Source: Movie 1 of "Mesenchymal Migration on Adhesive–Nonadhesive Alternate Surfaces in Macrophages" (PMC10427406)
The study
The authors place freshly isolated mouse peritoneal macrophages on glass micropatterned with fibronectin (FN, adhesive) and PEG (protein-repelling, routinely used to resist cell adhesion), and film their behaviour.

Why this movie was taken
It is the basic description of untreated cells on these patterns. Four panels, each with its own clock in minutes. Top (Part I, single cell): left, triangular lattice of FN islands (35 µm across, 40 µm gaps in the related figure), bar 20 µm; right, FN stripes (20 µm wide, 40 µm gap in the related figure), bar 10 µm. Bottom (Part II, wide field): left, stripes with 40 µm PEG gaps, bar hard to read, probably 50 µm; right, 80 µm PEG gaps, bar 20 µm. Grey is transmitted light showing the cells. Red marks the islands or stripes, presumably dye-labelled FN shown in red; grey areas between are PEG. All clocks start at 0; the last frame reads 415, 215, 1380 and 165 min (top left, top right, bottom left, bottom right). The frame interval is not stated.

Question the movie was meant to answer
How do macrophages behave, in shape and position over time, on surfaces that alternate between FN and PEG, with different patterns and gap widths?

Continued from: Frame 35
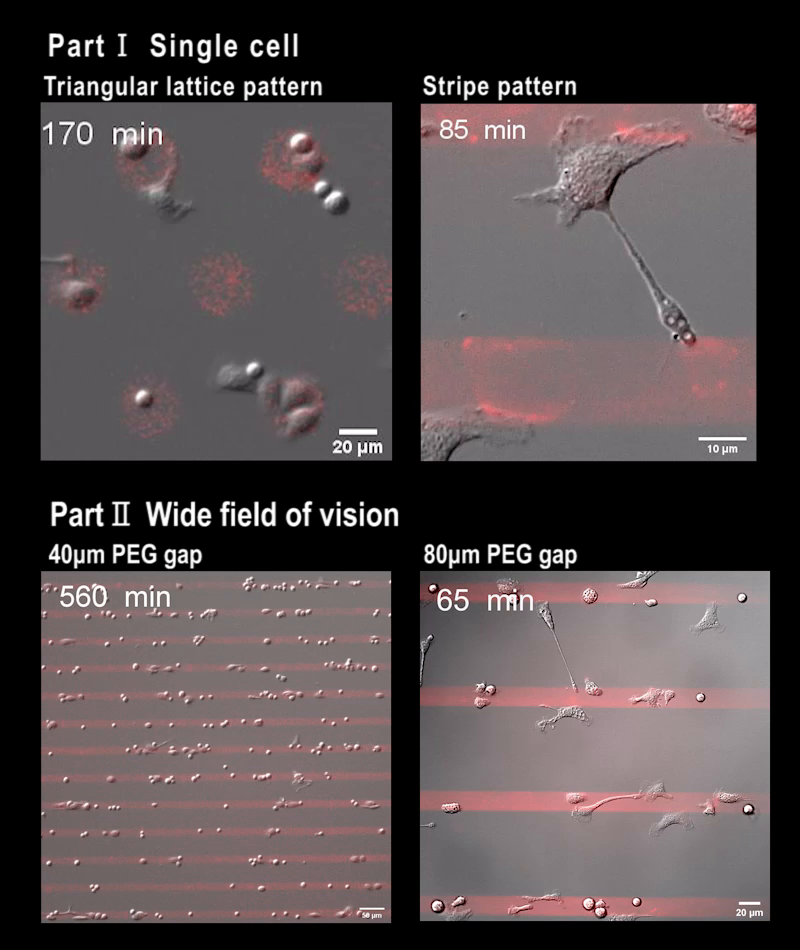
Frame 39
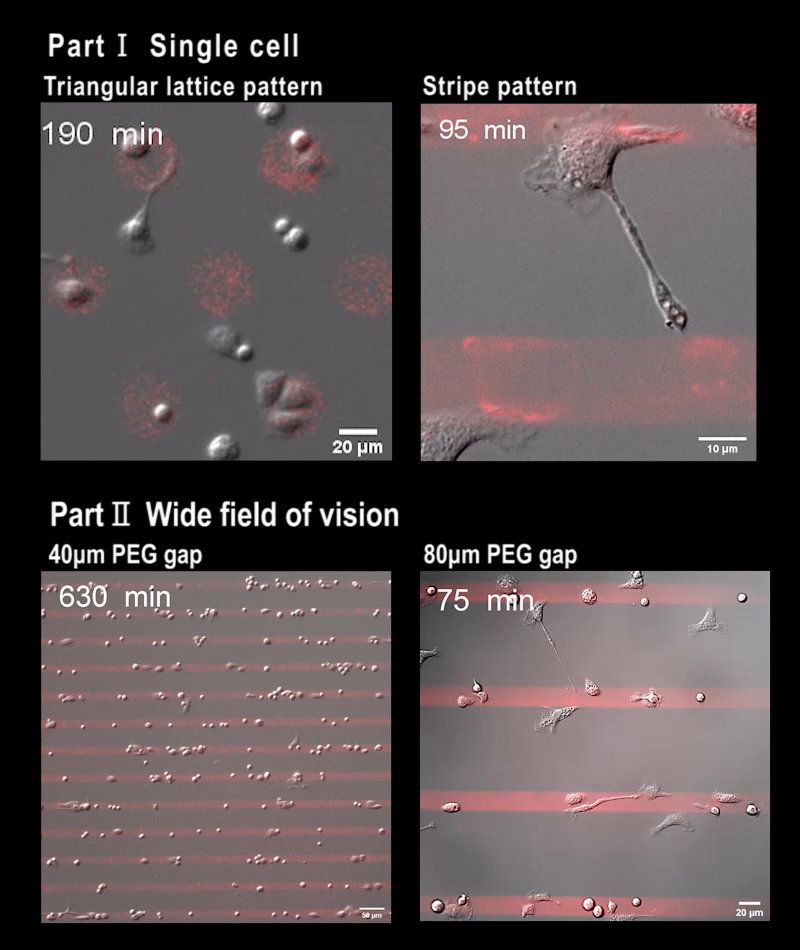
The bridging macrophage completes its crossing as its rear adhesion finally fails. The old foot holds the stripe edge until about 90 min, and by 95 min it sits 2-3 µm out over PEG. It does not snap forward, so it probably peels off slowly or still has weak hold. The leading arm stays on the far fibronectin. Meanwhile the side spike disappears by 90 min and a new ruffled lamella opens over PEG by 95, so capture has not stopped the cell probing.

The macrophage bridging the 80 µm gap behaves alike. It lays a small front foot on the far stripe by 70-75 min, yet swings a lamella back over PEG, and its tail, now about 70 µm long, remains rooted on the first stripe.

On the lattice, the reversed macrophage crawls about 20 µm off the upper-left island behind a fan-like front, its tail curving along that island's rim: fibronectin is again the rear anchor. Between the lower islands, another macrophage moves nearly to the empty central island, with a small round body keeping pace, probably attached. Two round cells also shift about 25 µm over PEG without visible lamellae, so drift is possible there.

At 630 min, most cells in the 40 µm field still occupy fibronectin.

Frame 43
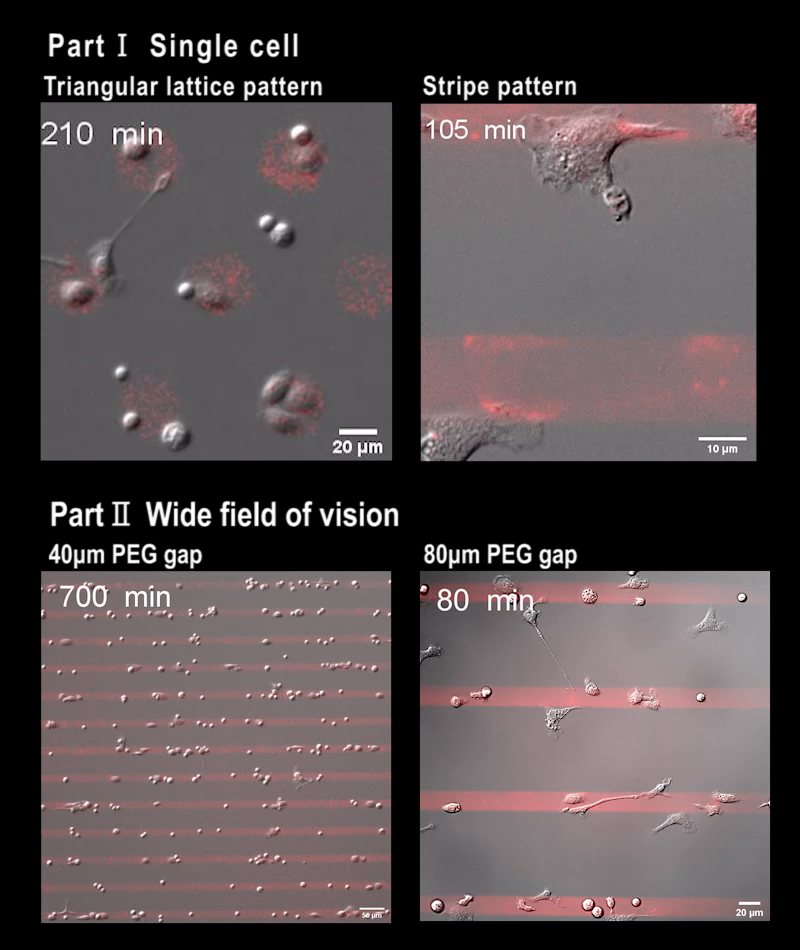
The bridging macrophage now clears its tail. The detached rear creeps only about 3-4 µm by 100 min, then recoils more than 20 µm by 105 min into a knobbed stub at the body. This pattern suggests stored contractile tension resisted by weak hold on PEG, and refines my last note: the tail had left fibronectin but was not yet free. The body spreads along the far stripe, its ruffled margin still over PEG.

On the lattice, the reversed macrophage crawls about 25 µm and its front reaches the left-hand island's edge. Its tail straightens to roughly 50 µm, while the rear gathers into a teardrop foot still on the old island, repeating the peeling seen on the stripes. At the central island, the other macrophage compacts, moves onto fibronectin by 205 min and flattens by 210, consistent with integrin recapture. The small refractile body shifts across it but stays attached, and is not visibly engulfed.

At 700 min, most cells in the 40 µm field remain on fibronectin.

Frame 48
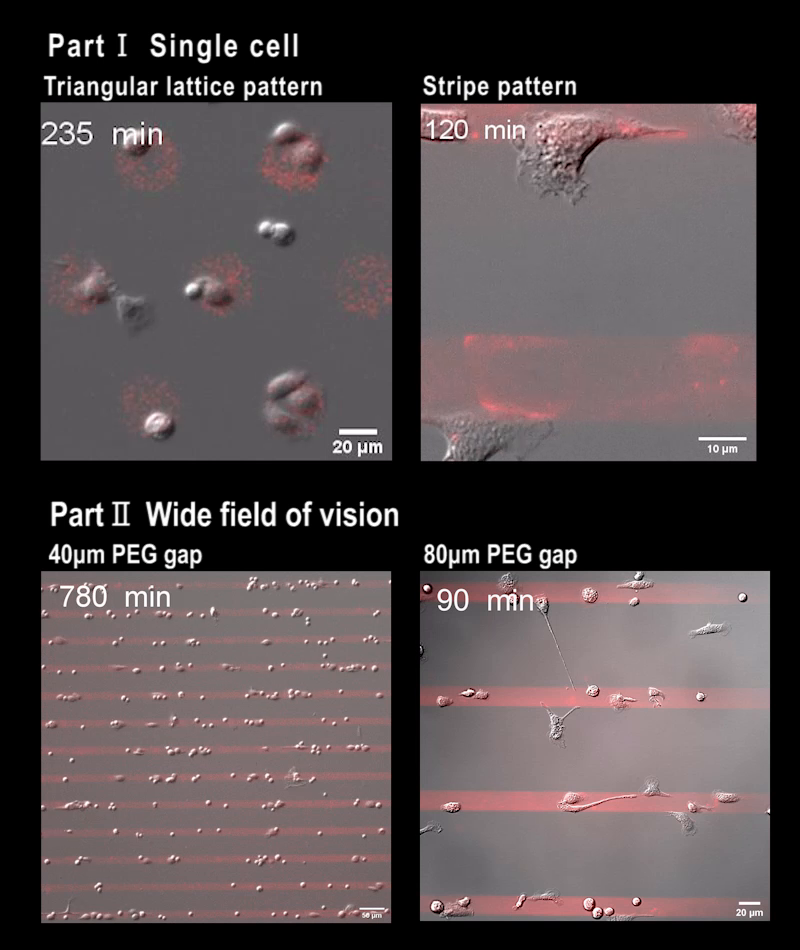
The reversed macrophage now repeats on the lattice the slow-then-fast tail release seen on the stripes. It does not stop at the left-hand island: by 215 min its body has slipped along the rim past the resident cell and opened a fan on the PEG beyond. Its teardrop foot stays at the old island until then, slips about 10 µm onto PEG by 220, and has retracted with the whole tail by 225. This supports weak, tension-bearing hold on PEG. The resident keeps its place on the island, so the flattened, ragged cell on PEG at 235 min, still joined to its neighbour by a beaded strand, is very probably the same reversed macrophage.

The bridging macrophage draws its tail stub into the body by 110 min. Despite its fibronectin foothold, it keeps a ragged, ruffled margin over PEG, reaching roughly 13 µm out by 120.

In the 80 µm field, the second bridging macrophage begins to pull its body onto the far stripe by 90 min, widening its foothold there while the long tail still reaches the stripe it left. Fibronectin thus holds both its front and its rear. Below it, another macrophage compacts on PEG, tethered to the stripe by a thin process. At 780 min, most cells in the 40 µm field remain on fibronectin.

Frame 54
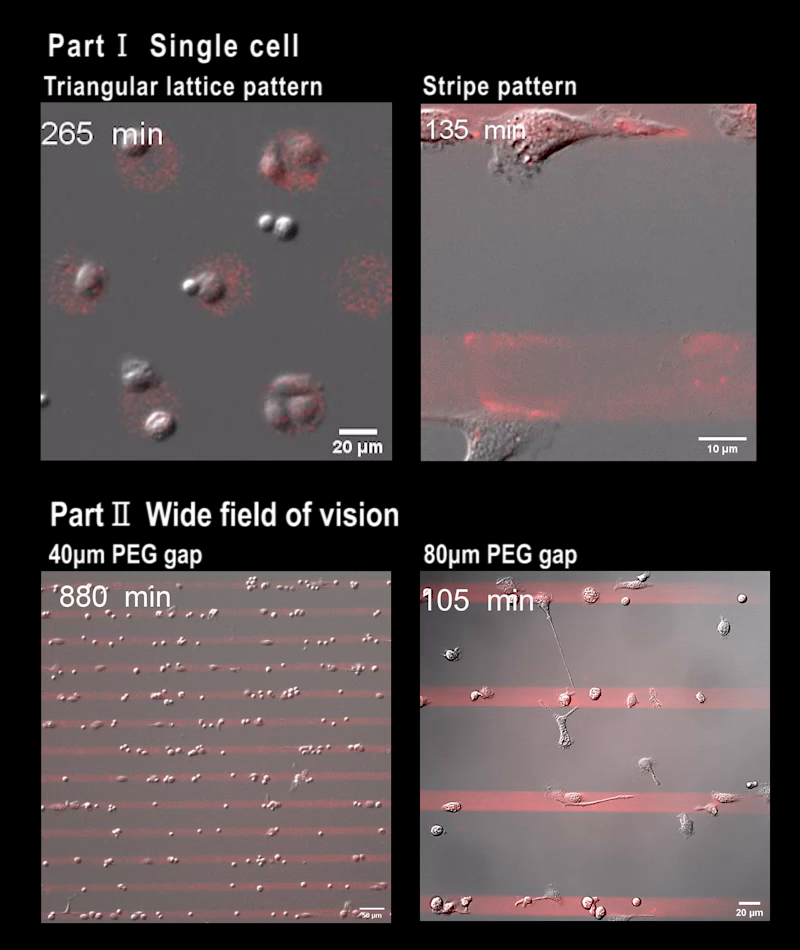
A macrophage crossing the lattice now shows its clearest sign yet of hold on PEG. The ragged cell loses contact with its neighbour on the left-hand island, compacts by about 250 min, then elongates toward the lower-left island. Between 255 and 260 min its tail tip stays put on PEG while the body moves on, drawing the tail out to roughly 20 µm. The tip has no visible link to fibronectin, so the anchor is probably PEG itself or material the cell left there. By 265 min the tail is gone and the body straddles the new island's edge, a crossing of about 30 µm.

In the stripe view, the bridging macrophage pulls its PEG margin back from about 13 to 8 µm and brings more of its body onto the stripe, settling on fibronectin while still ruffling.

In the 80 µm field, one macrophage leaves its stripe for PEG, trailing a tail, while an elongated cell on PEG compacts. At 880 min, most cells in the 40 µm field keep to fibronectin.

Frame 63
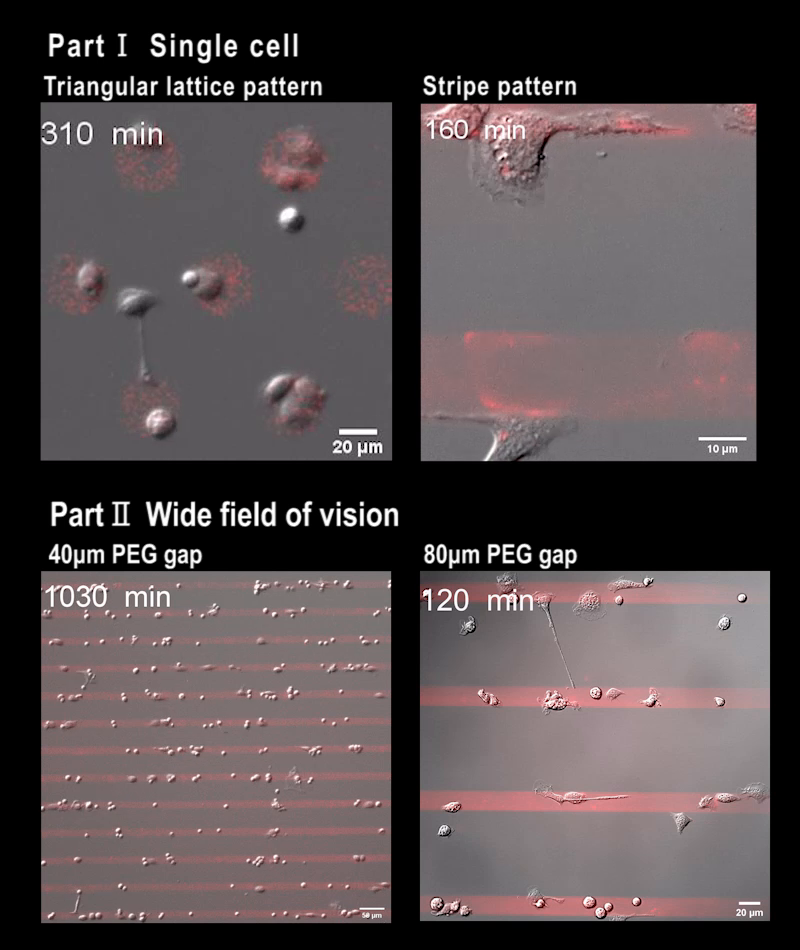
The macrophage that had reached the lower-left lattice island leaves again, so renewed contact with fibronectin does not hold it. From 270 min it spreads back onto PEG and nears the left-hand island. It then turns toward the centre, leaving a thin process pointing back along its path at 300 min that is gone by 310. Meanwhile its tail straightens to about 40 µm, ending in a small foot still on the old island's rim, so fibronectin again probably serves as rear anchor while the front repolarises.

In the stripe view, my "settling" was premature: between 145 and 160 min the bridging macrophage pushes its vesicle-rich body and a ruffled margin about 14 µm over PEG, yet keeps its arm along the stripe.

In the 80 µm gap, a macrophage with two arms on the stripe contracts onto fibronectin within 5 min, probably using them as tethers, while the gap-spanning tail above persists. At 1030 min, most cells in the 40 µm field remain on fibronectin.

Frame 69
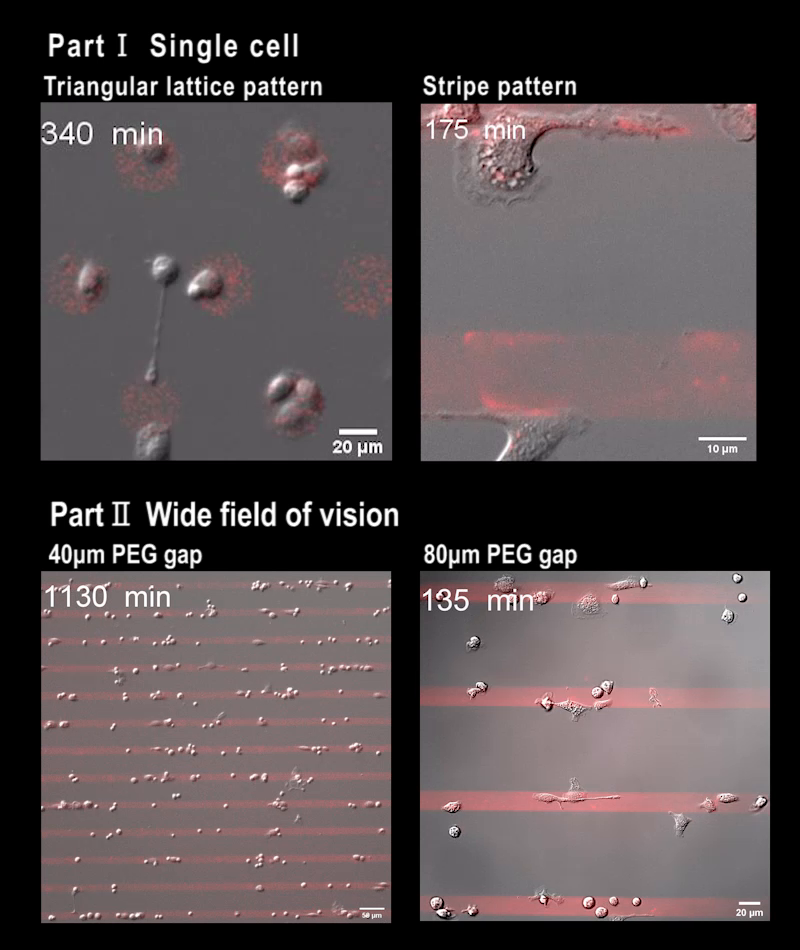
The tethered lattice macrophage now swings about its rear anchor, re-choosing its front while the same foot holds at the lower-left island's rim. It first withdraws a short process aimed at the central island, leaving a small remnant on PEG at 320 min, as if the tip had stuck there. It moves up to the left-hand island's occupant by 320-325 min, backs off with a thin arm still reaching that neighbour, and by 340 min has rounded near the central island. Its tail lengthens from about 40 to 55 µm without releasing. Repeated repolarisation on PEG thus coexists with a durable fibronectin anchor.

The lower-left island's own resident, rounded until now, slides off the far rim onto PEG between 335 and 340 min. A round cell on PEG becomes irregular and joins the occupied upper-right island by 340 min. In contrast, a small body covers roughly 40-60 µm per 5 min and is probably drifting, not crawling.

In the 80 µm field, the second bridging macrophage completes its crossing. Its tail lets go of the first stripe between 125 and 130 min and recoils to a stub at the body on the far stripe, consistent with release of stored tension. The first bridging macrophage keeps a ruffled lamella about 15 µm over PEG. Most cells in the 40 µm field remain on fibronectin at 1130 min.

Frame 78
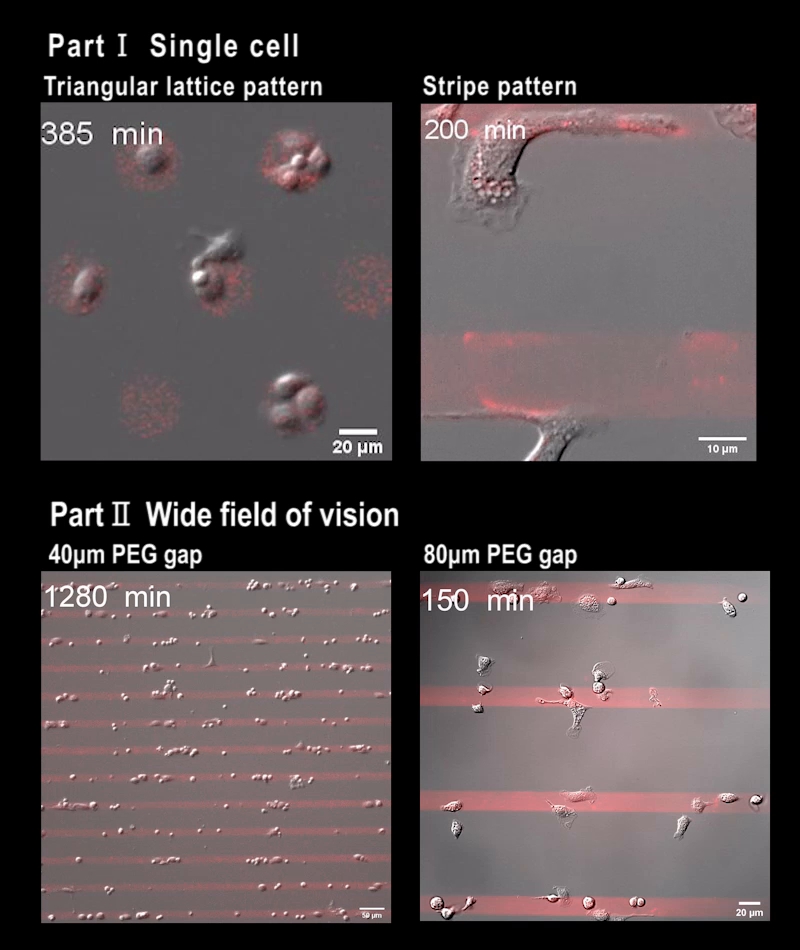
The tethered lattice macrophage finally gives up its fibronectin anchor. It moves up to the central island's occupant by 350 min and past it to the far side by 360, stretching the tail from about 55 to 75 µm. The swollen foot pulls away from the lower-left island's rim first, about 20 µm out over PEG by 370, while a tapered tip still touches that rim at 375. Between 375 and 380 the tip lets go and the tail collapses to a ragged stub beside the occupant, gone by 385. This again fits slow peeling, then contractile recoil. With its former resident also gone, the lower-left island now stands empty. The macrophage does not settle on the central island: its body stays at the rim behind a spiky, ruffled front over PEG.

The bridging macrophage in the stripe view pushes its body and ruffled margin from about 15 to 20 µm over PEG while keeping its arm on the stripe, so fibronectin still serves as an anchor without confining it.

In the 80 µm gap, one macrophage extends a lamella roughly 25 µm off its stripe within 10-15 min, while another, rounded on PEG until now, regains the stripe's edge by 150 min. The cell that crossed the gap has spread on the far stripe. At 1280 min, most cells in the 40 µm field remain on fibronectin.

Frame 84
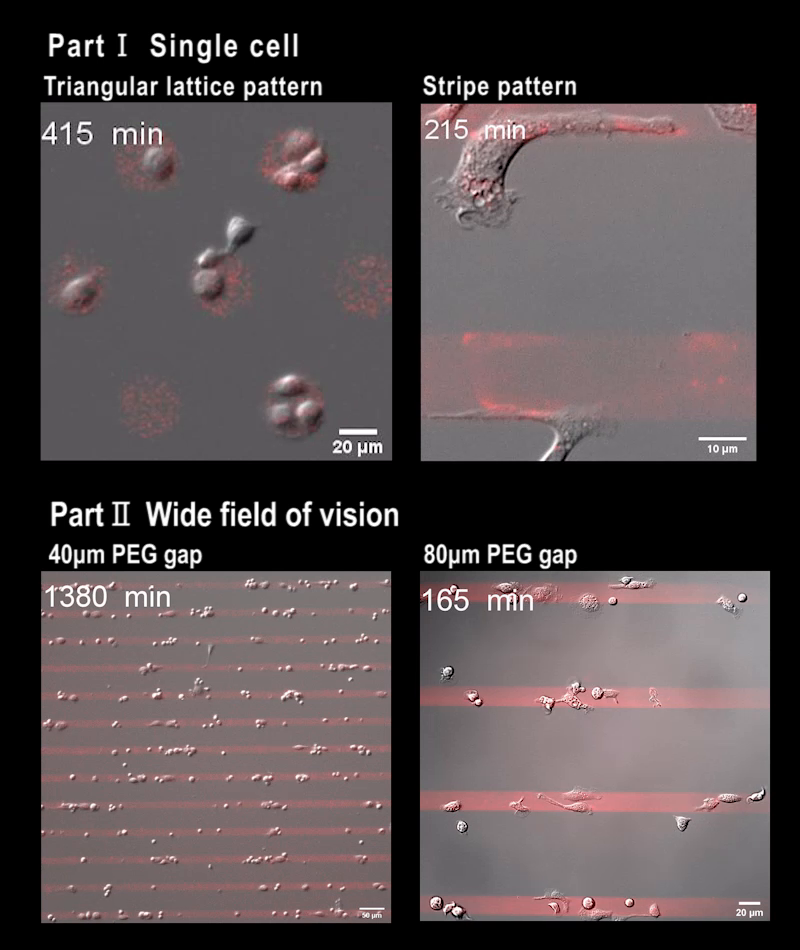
The central lattice macrophage ends the film as it has spent much of it, crawling over PEG while its rear lags at the island. Its spiky front compacts by 395 min, the body moves about 20 µm out by 405, and the trailing neck stretches to roughly 20 µm, then shortens by 415. The small refractile body beside the occupant is displaced toward the neck at that point, so it may be joined to the tail and pulled by its contraction. In contrast, a round body leaves the upper-right island after 400 min and covers about 60 µm in 5 min, probably drifting.

The bridging macrophage reshapes its ruffles without net advance, about 20 µm over PEG, still anchored along fibronectin. In the 80 µm field, the macrophage that extended off its stripe withdraws by 160 min.

After 1380 min, most cells in the 40 µm field remain on fibronectin. Overall, fibronectin biases where macrophages stay and anchors their rears, while PEG permits crawling, probably through weak, releasable hold whose molecules remain unidentified here.

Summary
Fibronectin acts as the macrophages' base and usual rear anchor, while PEG supports protrusion, crawling and re-choosing a front. On the lattice, one cell carried its body onto PEG by 30 min, lost its last island link by 75-80, reversed and reached another island by 150. It, very probably, then left three islands in turn, with tails up to about 75 µm peeling slowly, then recoiling (215-225 and 375-380 min). In the stripe view, a macrophage probed PEG with splitting lamellae, touched the opposite stripe at 40-45 min, shifted its mass there, lost its old foothold by 95 and recoiled by 105. It ended with an arm on fibronectin and its body about 20 µm over PEG. In the 80 µm field, a macrophage crossed the whole gap: front at the far stripe by 65 min, body moving on from about 90, tail released at 125-130. In the 40 µm wide field, most cells stayed on fibronectin through 1380 min. Probable machinery is actin protrusion, integrin adhesion to fibronectin and myosin contraction; none was labelled here. In the same study's Movie 6, cells over PEG draw back to fibronectin under drugs that block actin assembly (cytochalasin D) or Arp2/3 (CK666).

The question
The movie answers it largely for single cells. Macrophages are biased toward fibronectin but not confined by PEG: they stretch, branch, compact and repolarise over it, and can cross gaps of 40 and 80 µm. Lattice frames at 30, 70 and 150 min, stripe frames at 45, 85 and 105 min and 80 µm frames at 65, 90 and 130 min show this best; lattice 120-135 and 255-260 min best support hold on PEG. The wide 40 µm field shows that excursions involve a minority, most numerous around 380-450 min. Gap width cannot be compared fairly because starting states, durations and magnifications differ. Fibronectin seems to be needed first: in the study's Movie 3, macrophages on PEG alone stay round through 330 min, and one on patterned PEG spreads only after touching fibronectin.

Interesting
First, the bridging macrophage fills with labelled material. Its part over PEG shows no fibronectin-label signal at 0 min, clear signal by 35, and vesicles brighter than the stripe itself from 160 to 215 min, while its thin lamella stays unlabelled. It probably takes up fibronectin. I saw no label left on the PEG it had crossed, so carried matrix as a foothold remains a guess, although in Movie 6 a retreating CK666-treated cell leaves labelled strands over PEG. Confidence is moderate for uptake, low for the foothold. Test with dye-only controls, lysosome markers, and sensitive staining of crawled-over PEG for fibronectin.

Second, tails slip slowly onto PEG, then recoil. PEG adhesion may be weak but load-bearing; in Movie 4, a micropipette dents a cell body over PEG while its lamellae stay put. Confidence is high for the sequence, moderate for the cause. Podosomes, integrin-containing adhesions common in migrating monocyte-lineage cells (PMC4294773), are candidates. Test with podosome staining, integrin blockade, myosin inhibition, and interference reflection imaging of contacts.

Third, the right-hand lattice islands diverge: the upper and lower ones hold several cells at 415 min, while the middle one stands empty, as does the lower-left, whose resident left at 335-350 min. Macrophages may attract or adhere to one another. Confidence is low with so few islands; uneven seeding could explain it. Test by comparing occupancy on many islands with random simulations and blocking chemokine receptors or cell-cell adhesion.

